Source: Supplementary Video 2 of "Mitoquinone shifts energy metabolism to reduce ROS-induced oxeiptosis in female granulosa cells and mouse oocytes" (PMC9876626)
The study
The authors expose cells of the human ovarian granulosa line HGL5 to hydrogen peroxide (H2O2, the source of "ROS"), with or without pretreatment with mitoquinone (MitoQ, a mitochondria-targeted antioxidant). They test how MitoQ affects mitochondria, energy metabolism and cell fate. They also study oocytes from aged mice.

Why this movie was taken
It is one of two time-lapse movies made to follow cell shape and organelle distribution under H2O2. The file does not name its condition; it is most likely H2O2 without MitoQ, but this is unsure. The stated protocol is 0.8 mM H2O2, with filming started directly after treatment at 37°C and 5% CO2. Single greyscale panel from a NanoLive 3D Cell Explorer; no dye is mentioned, so brightness probably reflects refractive index rather than a specific marker. The printed clock runs from 0 to 119 min over 364 frames (about 20 s apart if evenly spaced). Scale bar 10 µm.

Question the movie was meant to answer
How, if at all, do the shape and visible contents of granulosa cells change over time during H2O2 exposure, and when?

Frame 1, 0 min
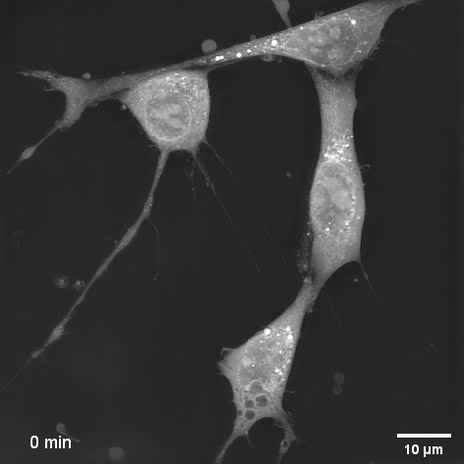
These are HGL5 cells, a human granulosa line from the ovarian cell type that nourishes the oocyte and makes steroid hormones. Their mitochondria supply ATP for ion pumps and the actin cytoskeleton, and carry out the first step of steroid synthesis. H2O2 enters cells readily, and in other cells an excess oxidises thiols, lipids and DNA, depolarises mitochondria and drains ATP. The experiment asks whether that load shows up as lost adhesion, altered shape or rearranged organelles, and when.

At the start, the cells look structurally intact and attached. They are spread or spindle-shaped, touch one another, and hold long processes and thin filopodia or retraction fibres under tension, which implies working adhesions and cytoskeleton. Their nuclei have smooth envelopes and dense inner bodies, probably nucleoli, with no condensed chromatin. Without a dye, contrast likely follows refractive index, so the very bright granules beside the nuclei and along one process are probably lipid droplets, expected in steroid-making cells, with some lysosomes possible. Mitochondria cannot be identified securely within the fine cytoplasmic texture. The lowest cell already contains several low-index vacuoles, perhaps macropinosomes or swollen endosomes; present at time zero, they cannot simply be credited to the peroxide. No plasma-membrane blebbing is evident on the cell bodies.

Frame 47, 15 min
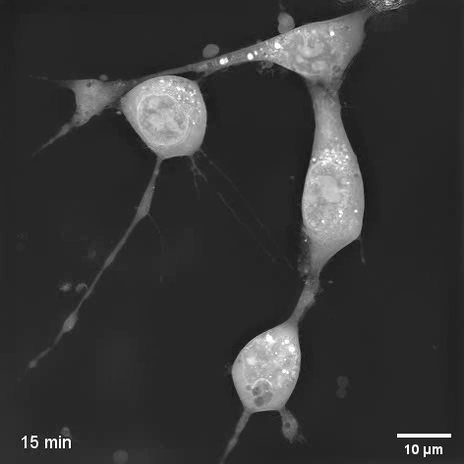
The cells are pulling in and rounding up, with tension now exceeding what their attachments can hold. The lowest cell loses its ruffled side and becomes a smooth ovoid. The middle cell's broad lower foot draws up into a narrow stalk as its body bulges around the nucleus, and the far-left process shortens, mostly after 13 min. Retraction is gradual and begins within the first few minutes: the lowest cell's outline has lost about 3% of its area by 4 min and 7% by 9 min, then holds nearly steady. It leaves fibres and beaded processes behind; one thin fibre appears to have lost its visible link to the rounded left cell.

So early a start fits signalling or direct oxidation better than new gene expression: peroxide can weaken focal adhesions and raise Rho-driven myosin contraction in other cells. That is a guess here, and handling or light stress is not excluded.

The lowest cell's vacuoles crowd into fewer, larger profiles, suggesting fusion or overlap. Granules pack closer to the nuclei, probably carried by the shrinking cytoplasm. Nuclei keep smooth envelopes without condensed chromatin, and the bodies do not bleb, so this is shape stress, not evident death.

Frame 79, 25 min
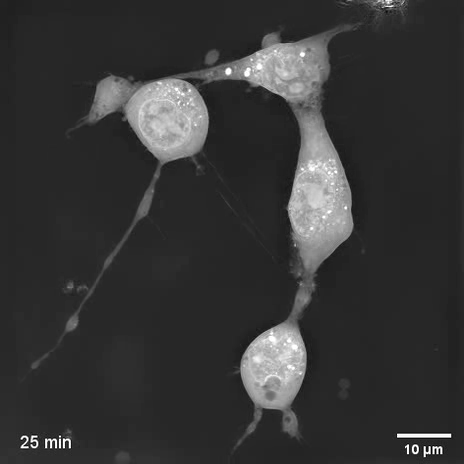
The cells keep contracting, and the top cell now loses its grip. Change is slow until about 20 min, then speeds up: its broad upper edge peels back to a thin tether still holding at the tip, and its body travels several micrometres. Meanwhile the far-left foot draws in its extensions and rounds up. That foot shows no nucleus and seems continuous with the top cell's long process, so it is probably that cell's other end; both ends yielding together suggests that tension along one cell has outrun its adhesions. The granules in the process draw closer to the body as it shortens.

The top cell stays joined to the middle cell, which shifts sideways too, so contacts between cells are outlasting attachments to the substrate. The left cell's long beaded process remains anchored while its fine side branches shrink.

The lowest cell's vacuoles occupy less area, perhaps through fusion, shrinkage or movement out of focus. Nuclei remain uncondensed and bodies unblebbed, so detachment precedes visible death. Weakened adhesion and increased myosin pull both fit.

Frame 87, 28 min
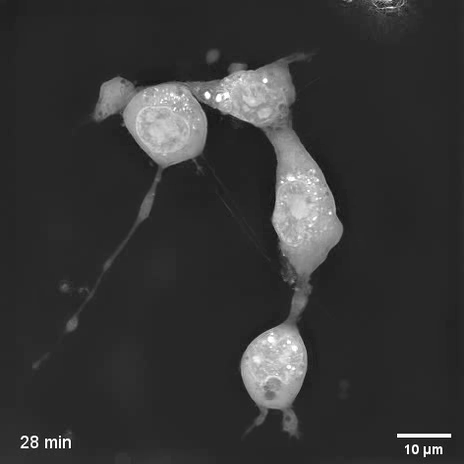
The top cell loses its last visible hold at the upper end, so its shortening process hauls the body toward the rounded left cell. The tether tip barely moves until about 26–27 min, while the body is already sliding; the tip then follows and the cell speeds up gradually, covering roughly 8 µm in all. A smooth pull rather than one elastic snap fits adhesions yielding progressively under sustained, probably actomyosin-driven, tension. The far-left foot moves only about a micrometre, so it is the firmer end, refining my earlier view that both ends were yielding together.

Granules in the process close up on the nucleus as its cytoplasm is drawn in. The middle cell is towed along and bends, showing the cell–cell link still bears load, while the lowest cell's body stays put and one thin foot shortens. The left cell's long process thins between its outer beads.

The middle cell's side bulges broadly, perhaps a retracting corner rather than a bleb. No nucleus shows clear condensation.

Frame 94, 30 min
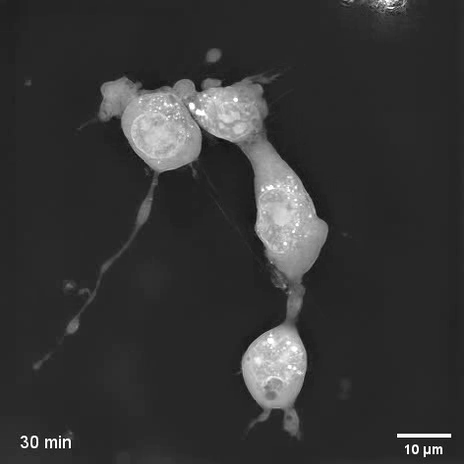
The top cell finishes drawing in its process, moving about another 5–6 µm until its body presses against the rounded left cell. The slide is fairly steady, consistent with continued contraction now that the free end trails as short fibres. The far-left foot barely travels, supporting its role as the firmer anchor. The middle cell is again towed along by a few micrometres, while the lowest cell holds its place.

The left cell shifts slightly and loses its pointed lower corner, and its long process becomes wavier. It has probably lost tension as its base moves toward its anchored tip, perhaps because the incoming neighbour pushes the cell.

The membrane now starts to bulge: from about 29 min a smooth round swelling grows where the top and left cells meet, while the top cell's free side and the foot become lobed. This could be early blebbing, with pressurised cytoplasm lifting weak cortex, or cytoplasm piling up from the shortened process. The visible nuclei remain uncondensed, so it does not yet establish apoptosis.

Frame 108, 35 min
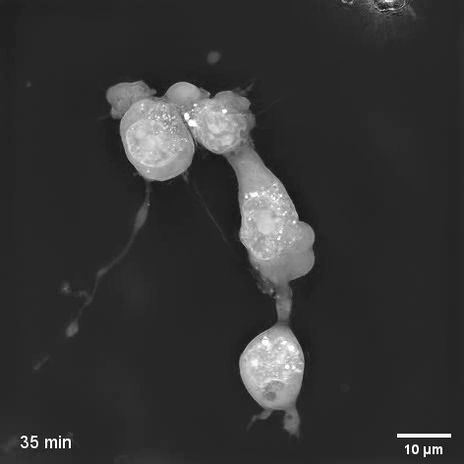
The cells shift from pulling in to bulging out, as the shrinking bodies push cytoplasm against a cortex that gives way locally. The swelling between the top and left cells widens from about 4 to 7 µm, with much of its growth by about 32 min. It lies along the top cell's former process, so that cell probably owns it. The middle cell's side bulge turns two-lobed after about 33 min and is smooth and nearly granule-free. This makes blebbing likelier than the retracting corner I suggested at 28 min. These lobes persist for minutes, whereas typical blebs in other cells retract within a minute or two (PMC4632591), so cortex repair may be slow, perhaps from actin oxidation or falling ATP.

The top, middle and left cells slide about another 3 µm further while the lowest holds. The far-left foot rounds up and shifts inward, so that anchor is now yielding too. The left cell's long process dims toward its tip, but so does the debris beside it, so focus explains this better than a break. Nuclei remain uncondensed.

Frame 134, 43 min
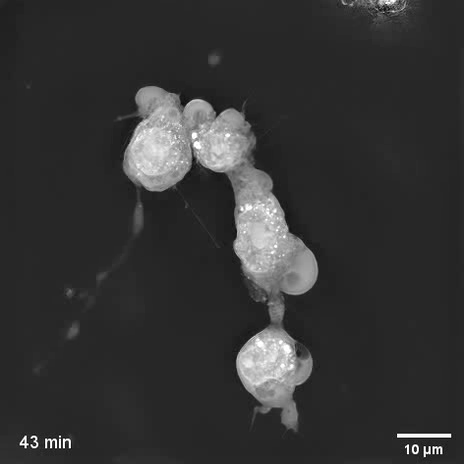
Blebbing now spreads to the lowest cell, and the blebs are slow to retract, as if the cortex can barely rebuild beneath the lifted membrane. On the middle cell the lower lobe inflates into a smooth sphere, about 9 µm across at 39–40 min and 10 µm by 43 min, while the upper lobe flattens into its shoulder, so cytoplasm has probably been pushed from one to the other. The swelling between the top and left cells narrows only from about 7 to 6 µm in eight minutes. A new bleb rises on the middle cell's upper neck at 41–43 min, and the lowest cell, smooth until then, bulges from about 40 min.

Round low-index inclusions appear within several blebs, clearest after about 42 min, and a very low-index pocket opens in the lowest cell's bleb. They are probably watery vacuoles or diluted cytoplasm, hinting at failing ion pumps and water entry. Low ATP or oxidised actin could explain the large, lasting blebs; typical apoptotic blebs in other cells cycle faster.

Contraction also continues: the top and middle cells slide about 4 µm toward the lowest cell, and the far-left foot slides about 5 µm onto the left cell, trailing a fibre, so that anchor has largely yielded. The left cell's nuclear outline softens, perhaps through focus, but no nucleus clearly condenses. Injury is advancing, but the death route remains unsettled.

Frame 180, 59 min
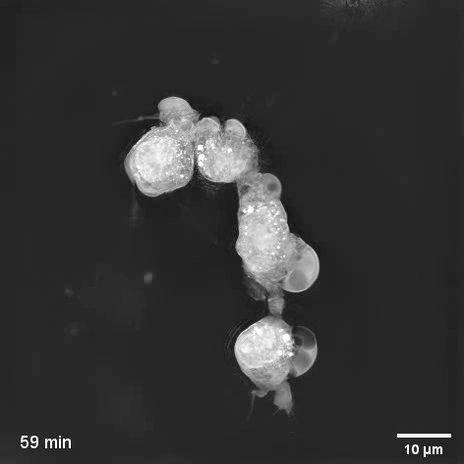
The cells have largely stopped contracting and blebbing anew; the change now is mostly water redistributing inside blebs that retract slowly if at all. In the middle cell's neck bleb a round low-index inclusion emerges by about 48 min and is sharp by 54–56 min, with a second pocket on the opposite side of the neck. The large side bleb stays near 10 µm while its inclusion widens, and the lowest cell's bleb grows from roughly 3.5 to 5 µm outward around a broadening watery pocket. Failing ion pumps and low ATP would explain this, though no ion or ATP signal is available.

Some contraction persists: the far-left foot slides another 4 µm along the left cell before stalling, and the lowest cell is drawn 1–2 µm toward its neighbour. The top cell's two blebs shrink slightly, so the cortex may not be wholly inert.

The bodies remain dense with crisp rims, arguing against bulk membrane rupture. Nuclear borders blur, but clear condensation is absent. The left cell's process fades and partly returns at 53–54 min, so its disappearance is at least partly focal.

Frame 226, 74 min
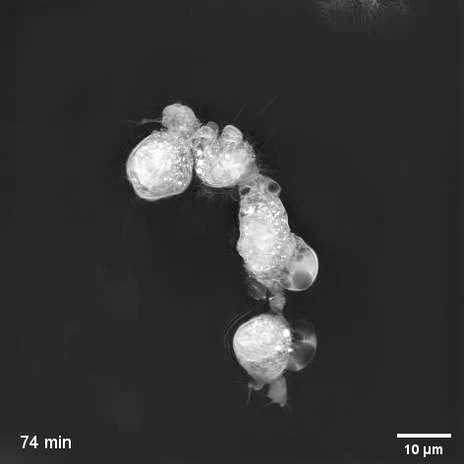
The cells are nearly static, drawing together by only about 1 µm end to end, so the main activity is slow condensation in some parts and vacuole growth in others. Their combined outline shrinks slightly while the bodies become denser. The middle cell's neck bleb shrinks, mostly after about 64 min, until it fits closely around its inclusion, which stays about 1.7 µm wide and loses contrast with the medium; the pocket opposite sharpens too. The left-hand foot loses its smooth cap and turns denser and more granular. Some blebs can thus shrink over tens of minutes, through residual cortical contraction or water loss.

The lowest cell's bleb keeps its size, but a second low-index pocket swells in its lower half and squeezes the remaining cytosol into a dense wedge between the two. Because that wedge keeps its contrast, enlarging watery vacuoles fit better than protein leakage. Small vacuoles also become clearer at the base of the middle cell's side bleb, and a small bleb appears between the top cell's two by about 63–66 min.

Dense bodies with crisp rims still argue against wholesale lysis. Nuclear regions look brighter without clear chromatin clumping, so the death route remains open.

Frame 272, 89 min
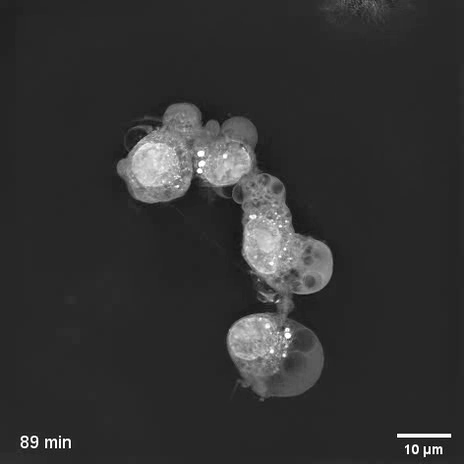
The cells abruptly lose control of their volume: between about 86 and 89 min, after 12 nearly quiet minutes, all four swell locally as their cytoplasm turns pale. Cytosol floods into the lowest cell's bleb around its two vacuoles, and the bleb expands from about 10 to 14 µm across as a thinning lobe in which the vacuoles start to fade. The middle cell's side bleb widens by about 2 µm, the top cell's right bleb nearly doubles to about 7 µm, and the left cell raises new blebs, one a nearly empty shell from the start.

Background and the brightest lipid-like granules stay unchanged, so this is unlikely to be only an imaging shift. Water influx, protein leakage through a damaged membrane, or both would dilute the cytoplasm this way; pump failure and lipid peroxidation are probable causes, and in oncosis generally, sodium influx drives the swelling (PMC3513597). The middle cell also fills with vacuoles.

Nuclei now stand out with sharp edges and coarse texture but are not fragmented, so this favours necrotic (oncotic) death over classical apoptosis. Outlines persist, so the membrane probably fails through small leaks, not by bursting. The paling starts in all four cells within about a minute, which suggests a shared threshold, coupling between cells (human granulosa-lutein cells express the gap-junction protein connexin 43 strongly, PMC10214552) or an outside disturbance.

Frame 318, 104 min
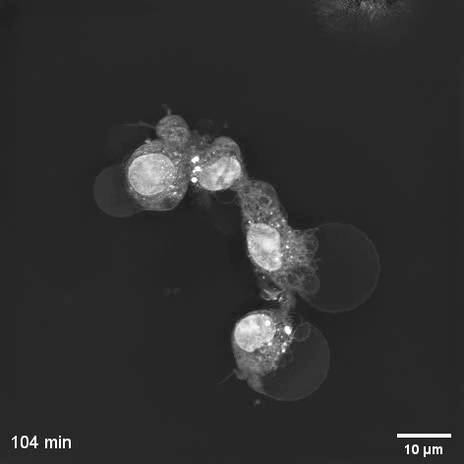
The cells complete their loss of volume and solute control. On the middle cell a new, paler lobe breaks out of the vacuole-filled side bleb at about 90–91 min and balloons into a nearly empty sphere, 15.5 µm across at 98 min and about 17 µm by 104 min, leaving the vacuoles heaped at its base. The left cell's small bleb reaches about 10 µm by 99–100 min, and a pale bleb swells in the angle between the top and middle cells. The lowest cell's lobe had nearly finished expanding by 91 min, so ballooning is staggered between cells even though their cytoplasm began to pale almost together; local cortical strength may decide when each bleb gives way.

The blebs keep fading after growth slows, and each cell's total contrast ends roughly a third to a half lower, which suggests soluble protein is leaking out as well as water entering. Vacuoles that looked hollow now show as thin rings, as if the surrounding cytosol has become as dilute as their contents. The top cell's right bleb enlarges, then draws back by 97–99 min, while its smaller ones fade. Thin outlines persist, so small membrane lesions are likelier than bursting, while granules and organelle meshwork stay behind.

Nuclei sharpen and shrink modestly, mostly before 96 min (the left from about 9 to 8 µm wide), suggesting late condensation. Without fragmentation, this strengthens the case for oncotic necrosis, though no permeability dye confirms it.

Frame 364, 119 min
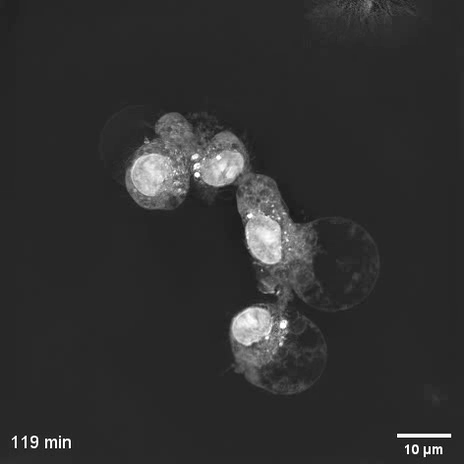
The swollen cells stop ballooning and behave like leaky shells whose remaining contents clump. The lowest cell's lobe, evenly pale at 104 min, becomes a coarse network of strands and pockets from about 108–109 min, and the middle cell's side bleb follows from about 112–114 min. Both nearly keep their size, about 15 and 17 µm, and the middle cell's bleb darkens almost to the level of the medium behind a still-continuous rim. Soluble protein is probably escaping while residual protein, membrane or cytoskeleton aggregates, perhaps through calcium entry or oxidative cross-linking. Clumping follows the order in which these two blebs ballooned, so it may simply track the time since each was diluted.

The left cell's lower bleb draws back into the body between about 104 and 108 min, shrinking without fading, so it collapses instead of merely leaving focus; a faint, larger shell above it shows as a ring at 119 min.

Nuclei stay sharp-edged and unfragmented, and their shrinkage has largely stopped. The sequence of retraction, persistent blebbing, late swelling and leakage favours oncotic necrosis, but this movie alone, with its condition unconfirmed, cannot prove that peroxide caused it.

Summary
HGL5 granulosa cells stay spread by balancing actomyosin tension against adhesion, and hold their volume with ATP-driven ion pumps and a sealed membrane. Over two hours, the cells visibly lose adhesion first and volume control later. They start spread, with long processes and smooth nuclei (0 min). They retract slowly from the first few minutes, faster from 20 min, and the top cell loses its last visible upper hold near 28 min, towing its still-attached neighbour. Blebs appear from 29 min and persist as large bulges by 43 min, which suggests slow or failed cortical repair. From 43 to 86 min contraction fades while low-index, probably watery, inclusions develop inside blebs. From 86–87 min the cytoplasm of all four cells pales almost together; blebs then balloon one after another, one to about 17 µm by 104 min, probably through water entry and protein leakage. By 119 min dense, modestly shrunken, unfragmented nuclei and lipid-like granules remain within faint shells. This favours oncotic necrosis over classical apoptosis, although no marker of ATP, permeability or caspases confirms it, and ROS-driven, caspase-independent programmes such as oxeiptosis (PMC11222317) cannot be told apart by shape alone.

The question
The movie answers the timing of shape change clearly for these four cells, and the question as a whole only partly. Shape changes first: retraction is measurable within 10 min, detachment occurs at 28 min and blebbing spreads at 29–43 min. Visible contents change in parallel: granules crowd toward nuclei by 28 min, inclusions appear in blebs by 43 min and are sharper at 74 min, and cytoplasm dilutes from 86–89 min, leaving prominent nuclei at 119 min. Mitochondria cannot be identified, so their redistribution stays unanswered. H2O2 is a plausible cause, but the condition is unconfirmed and no untreated control is identified. In the companion movie, also of unnamed condition, cells crawl, bleb, respread and divide through a printed 89 min, so this kind of imaging is not lethal in itself; however, they move and divide improbably fast for that clock, so times should not be compared. Handling or light stress remains possible here.

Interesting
1. The cells pause between blebbing and ballooning, nearly quiet from about 74 to 86 min, then begin to pale within about a minute of one another. This could mark a shared threshold of ATP loss or lipid peroxidation, or spread through gap junctions. The delay and near-synchrony are clear; the cause is a guess. Image propidium iodide entry with an ATP sensor and a lipid-peroxidation probe, with and without ferrostatin-1, the osmoprotectant PEG or a gap-junction blocker, and compare isolated cells.

2. Cell–cell links outlast substrate attachments: the detaching top cell tows the middle cell at 28–30 min. Peroxide may weaken integrin adhesions before cadherin junctions, or the links may be residual cytoplasmic bridges. The towing is secure, the molecules unknown. Follow tagged paxillin and N-cadherin, and inhibit myosin.

3. Low-index inclusions form in blebs, then many appear as thin rings as the cytosol fades. They may be membrane-bound vacuoles that survive cytosolic leakage. I am moderately confident, since focus could contribute. Label membranes, load a fluid-phase dextran, and express soluble GFP to time protein loss.

